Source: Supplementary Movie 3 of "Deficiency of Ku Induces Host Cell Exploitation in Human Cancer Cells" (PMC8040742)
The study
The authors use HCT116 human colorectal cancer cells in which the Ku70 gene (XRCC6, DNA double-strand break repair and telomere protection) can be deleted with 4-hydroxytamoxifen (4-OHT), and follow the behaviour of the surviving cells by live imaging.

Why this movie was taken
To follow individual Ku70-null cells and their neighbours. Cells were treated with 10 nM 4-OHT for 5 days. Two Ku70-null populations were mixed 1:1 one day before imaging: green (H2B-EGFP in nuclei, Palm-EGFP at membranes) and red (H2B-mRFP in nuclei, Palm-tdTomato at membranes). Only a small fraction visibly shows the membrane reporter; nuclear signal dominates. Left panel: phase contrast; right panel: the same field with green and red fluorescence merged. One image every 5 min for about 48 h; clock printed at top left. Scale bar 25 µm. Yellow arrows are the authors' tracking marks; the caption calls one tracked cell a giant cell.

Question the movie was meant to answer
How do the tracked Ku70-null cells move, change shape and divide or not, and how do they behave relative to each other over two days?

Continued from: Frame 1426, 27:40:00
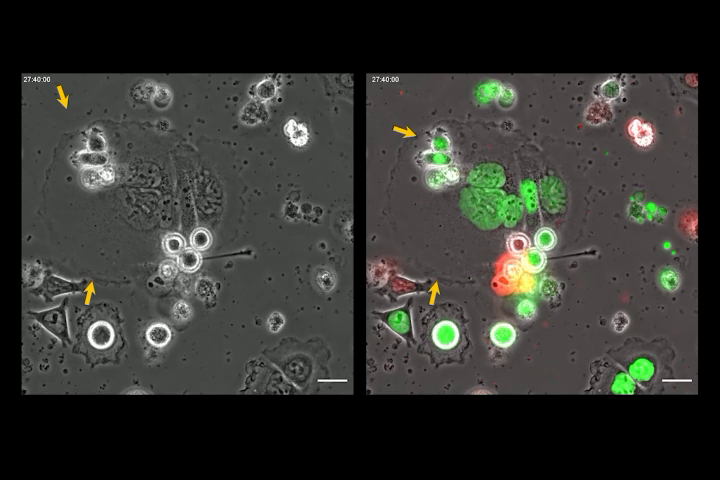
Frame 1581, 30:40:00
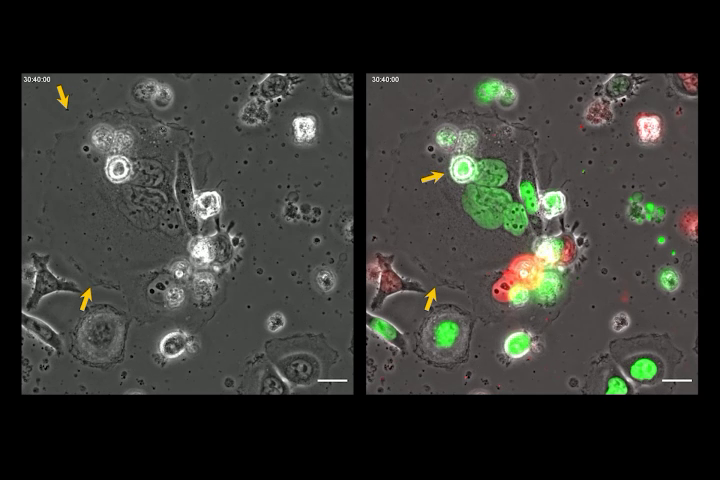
The three-way division of the second tracked cell now fails completely. Its two remaining H2B-EGFP bodies, the third having already rejoined, lose their flattened edges, press together by 29:10 and are one round cell with one chromatin mass by 30:05, about as wide as before it split (roughly 22 µm). Regressed cytokinesis explains this; because all products return, the cell is probably polyploid. The two pale, granular bodies beside it are the remains of the small EGFP cell that died at 20:15–20:40, not lost daughters. The rejoined cell sits against the giant's nuclear lobes.

The right-hand cell of the central EGFP pair abruptly loses its lamella by 28:10, rears up on fine retraction fibres and blebs from 28:40. Actomyosin contraction after adhesion loss probably drives this; death is likely but not certain. Its partner persists as a separate spindle, ruling out lasting fusion, and the giant stays spread with uncondensed lobes.

Below the giant, the round EGFP cell with a flat lamella spreads without dividing, keeping one H2B-EGFP mass. In the cluster, a dim mRFP cell shows its nucleus bent into a crescent round an EGFP body inside what looks like one bright outline at 30:05–30:20, then sends out protrusions by 30:40: a cell-in-cell or tight stacking.

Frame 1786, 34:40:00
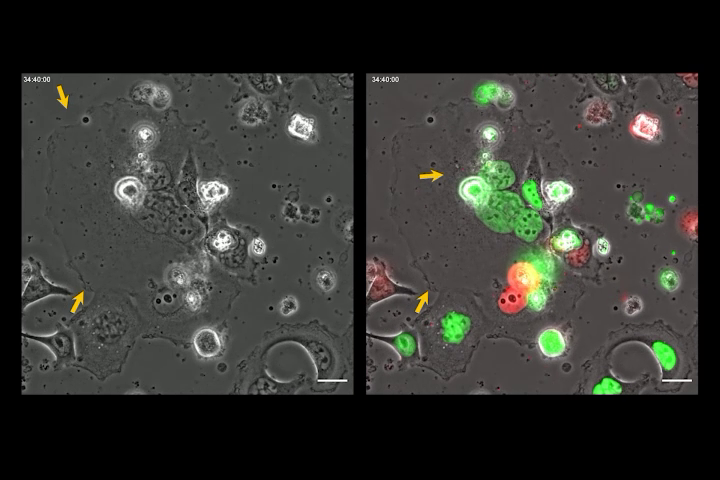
The clearest candidate so far for one Ku70-null cell engulfing another appears in the cluster. The dim mRFP cell sending out protrusions at 30:40 spreads, and its nucleus stays bent around a round EGFP body. By 34:40 that body is smaller and lies within the mRFP cell's outline, partly rimmed by red-reporter signal. This could be entosis or uptake of a dying neighbour, but lying on top of the cell would look similar.

The giant stays spread, extending its lamella to meet the flat EGFP cell below. That cell thins, and its H2B-EGFP mass becomes scalloped and lobed without division. This is the cell whose three-way cleavage at 19:10 regressed and which rounded again from 24:15 until about 28:00, so failed cytokinesis followed by mitotic slippage is a likely route to such a nucleus.

The second tracked cell stays round, slipping along the giant's lobes, while the pale remains of the dead small EGFP cell string out into a chain by 32:05. Another EGFP cell rounds completely by 34:00. At the lower edge, an EGFP nucleus bows around a smooth space opening from 32:05, either a vacuole or an enclosed gap.

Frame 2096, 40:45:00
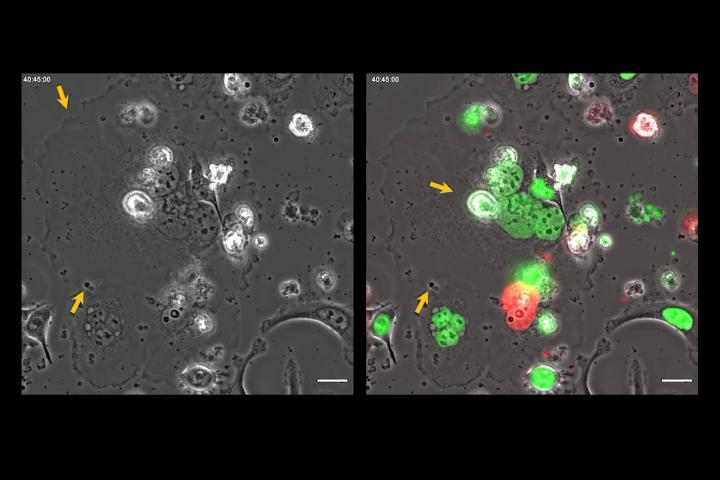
The dim mRFP cell, the candidate for engulfing a neighbour, now collapses rather than continuing as a stable host. It rounds up by 36:45, blebs by 37:40 and becomes a granular, refractile mass, probably dying. An EGFP body stays pressed against or within it to 40:45, so entosis, uptake of a dying cell and stacking remain unresolved. The bright mRFP nucleus lower in the cluster belongs to another cell and stays smooth, with dark, nucleolus-like spots.

The flat EGFP cell survives, and its chromatin deepens into several rounded lobes beside small vacuoles, without division. With a failed three-way cleavage behind it, this is probably a polyploid nucleus that re-formed in lobes after mitosis, though abnormal nuclear shaping in interphase could add to it. The giant spreads further, its lobes uncondensed, and meets this cell without mixing their nuclei.

The EGFP cell rounded at 34:00 extends fine spikes by 36:45 and partly flattens with one H2B-EGFP mass, so it has not divided. The second tracked cell shifts along the giant's lobes, still round.

The smooth space at the lower edge widens and breaks open as the EGFP cell stretches into an arch, so it was a gap between cells, not a vacuole.

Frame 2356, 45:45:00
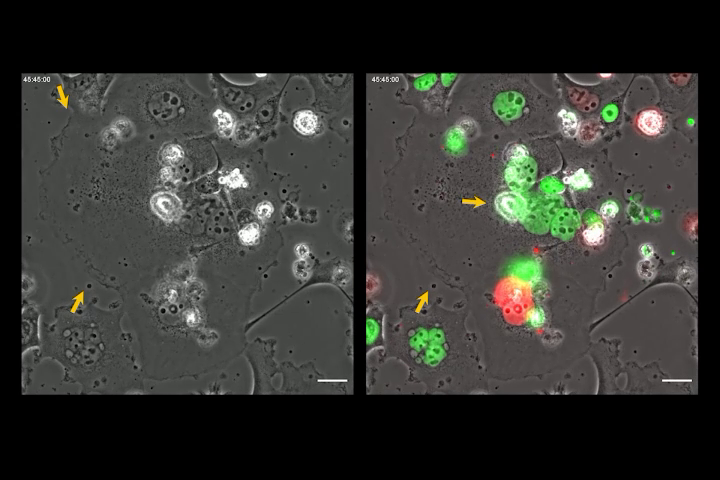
The large, flat Ku70-null cells now part rather than merge. A smooth gap opens between the giant and the flat EGFP cell by 41:35 and widens. A second gap cuts in on the flat cell's other side by 43:15, and it contracts into a smaller polygon, probably as actomyosin tension overcomes weak contacts. Its chromatin keeps the same rounded lobes, so they form a stable interphase nucleus.

The collapsed dim mRFP cell stays a refractile, granular mass, consistent with death, while the EGFP body against it keeps a smooth face. The cluster's other, bright mRFP cell is alive: its nucleus is smooth with dark, nucleolus-like spots at 45:45, and a broad thin sheet spreads around it. The EGFP body beside that nucleus is out of focus, favouring stacking over engulfment.

The giant remains spread with uncondensed lobes. The second tracked cell, still rounded but with a slightly angular outline, shifts over its nuclear region from 42:20; lying on top seems likelier than internalisation, since the lobe beneath is not bent into a crescent. The central EGFP spindle extends a curved process between the giant's lobes, its nucleus distinct.

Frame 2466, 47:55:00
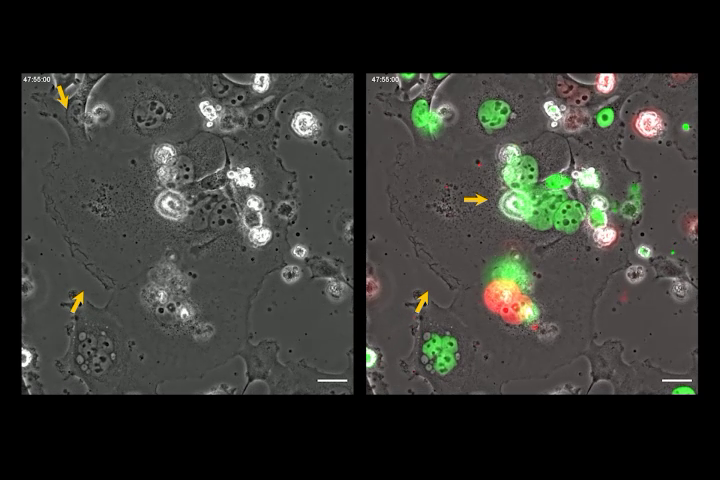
The giant reaches the end of the recording still spread, polyploid-looking and in interphase. Its outer margin ruffles without a large net advance, and its uncondensed H2B-EGFP lobes keep their nucleoli, so in two days it neither divided nor visibly fused with an mRFP cell. Its growth was in spread area, through sustained adhesion and protrusion.

The second tracked cell is still active against those lobes: it draws out into an oval at about 46:20–46:45 and then becomes compact again. Its concentric rims could suggest a cell within a cell, but phase halos from a thick sphere lying on the giant explain them as well.

The EGFP body held against the collapsed dim mRFP cell slides free of it between about 46:10 and 47:05 and ends as a smooth oval beside the refractile remnant. It has therefore probably outlived that cell, as an engulfed or merely attached living cell would, and was not digested.

The EGFP cell with lobed chromatin draws in its near edge by 46:50, then becomes narrower and taller; vesicles ring its nucleus, consistent with stress, but no chromosomes condense. The EGFP body near the bright mRFP nucleus stays blurred above it, still favouring stacking.

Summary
Ku70 normally protects DNA ends and telomeres, so these Ku70-null HCT116 cells may carry damaged or fused chromosomes that obstruct division, although Ku70 loss in another human line killed without clear telomere loss (PMC10374653). Rounded cells often did reach cleavage after hours of delay, but the products came back together. One mRFP cell cleaved at 10:40–10:55 and its daughters rejoined by 16:05; a large EGFP cell blebbed and indented at 16:15–16:30 and was one sphere at 16:35; another EGFP cell split three ways at 19:10–19:15 and was one cell by 20:50, later flat with multilobed chromatin. The second tracked cell rounded at 11:45, split into three unequal bodies at 26:20–26:35, had two by about 27:05 and was one again by 30:05, then lay on or within the giant's nuclear region from about 42:20. Other cells respread undivided or died. The giant, multilobed from the start, stayed in interphase throughout. It polarised and left its neighbours (03:20–04:55), contracted to a smooth oval (17:05–18:35), then spread from 19:15 into a sheet roughly 160 µm across, shared with two neighbours by 20:40, and stayed flat to the end. Actin protrusion and adhesion probably drive this cycle.

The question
The movie answers largely. Movement and shape are clear: the giant crawls, contracts and spreads enormously without dividing (00:00, 09:05, 18:35, 27:40, 47:55). The second cell goes from spread to persistently round, then through a late three-way division that fails and rejoins, which identifies its long round state as mitotic arrest. The pale bodies beside it at 30:10 are an earlier dead neighbour, not lost daughters. Neighbours touch, crawl over each other and part, mostly keeping separate borders. Most double signal moved with contact, so it was overlap, and no mRFP–EGFP fusion is established. Whether the giant engulfs the second cell is unresolved: the concentric rims at 47:55 fit a cell within a cell or a sphere resting on top.

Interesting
First, failed cytokinesis recurs (16:05, 20:50, 30:05) and links small cells to polyploid ones: the cell that rejoined at 20:50 became the flat cell with lobed chromatin. I am confident of the rejoining, less sure whether furrows regressed or daughters fused, and why the division was three-way. Imaging centrosomes, chromatin bridges, midbody and membrane, with and without Ku70 re-expression, would test this.

Second, two cells may be cell-in-cell: the rejoined round cell among the giant's lobes (42:20–47:55) and the EGFP body that a dim mRFP nucleus bends around (30:05–34:40), which slides free after that mRFP cell collapses (46:10–47:05). Confidence in true internalisation is low, and for the giant I lean slightly toward lying on top. Confocal sections, a differently labelled giant, LAMP1 or LC3 staining, and a ROCK inhibitor, which blocks entosis in other cells, would separate these.

Third, the giant and several neighbours spread together from about 19:15 to 20:40 after hours of rounding. Another field of the study (Movie 1) shows the same focus jump at 19:20 and the same spreading, so a shared cue is likely; whether it was fresh medium, temperature or another disturbance is a guess. Logging conditions, imaging Ku70-positive controls and staining paxillin would test it.

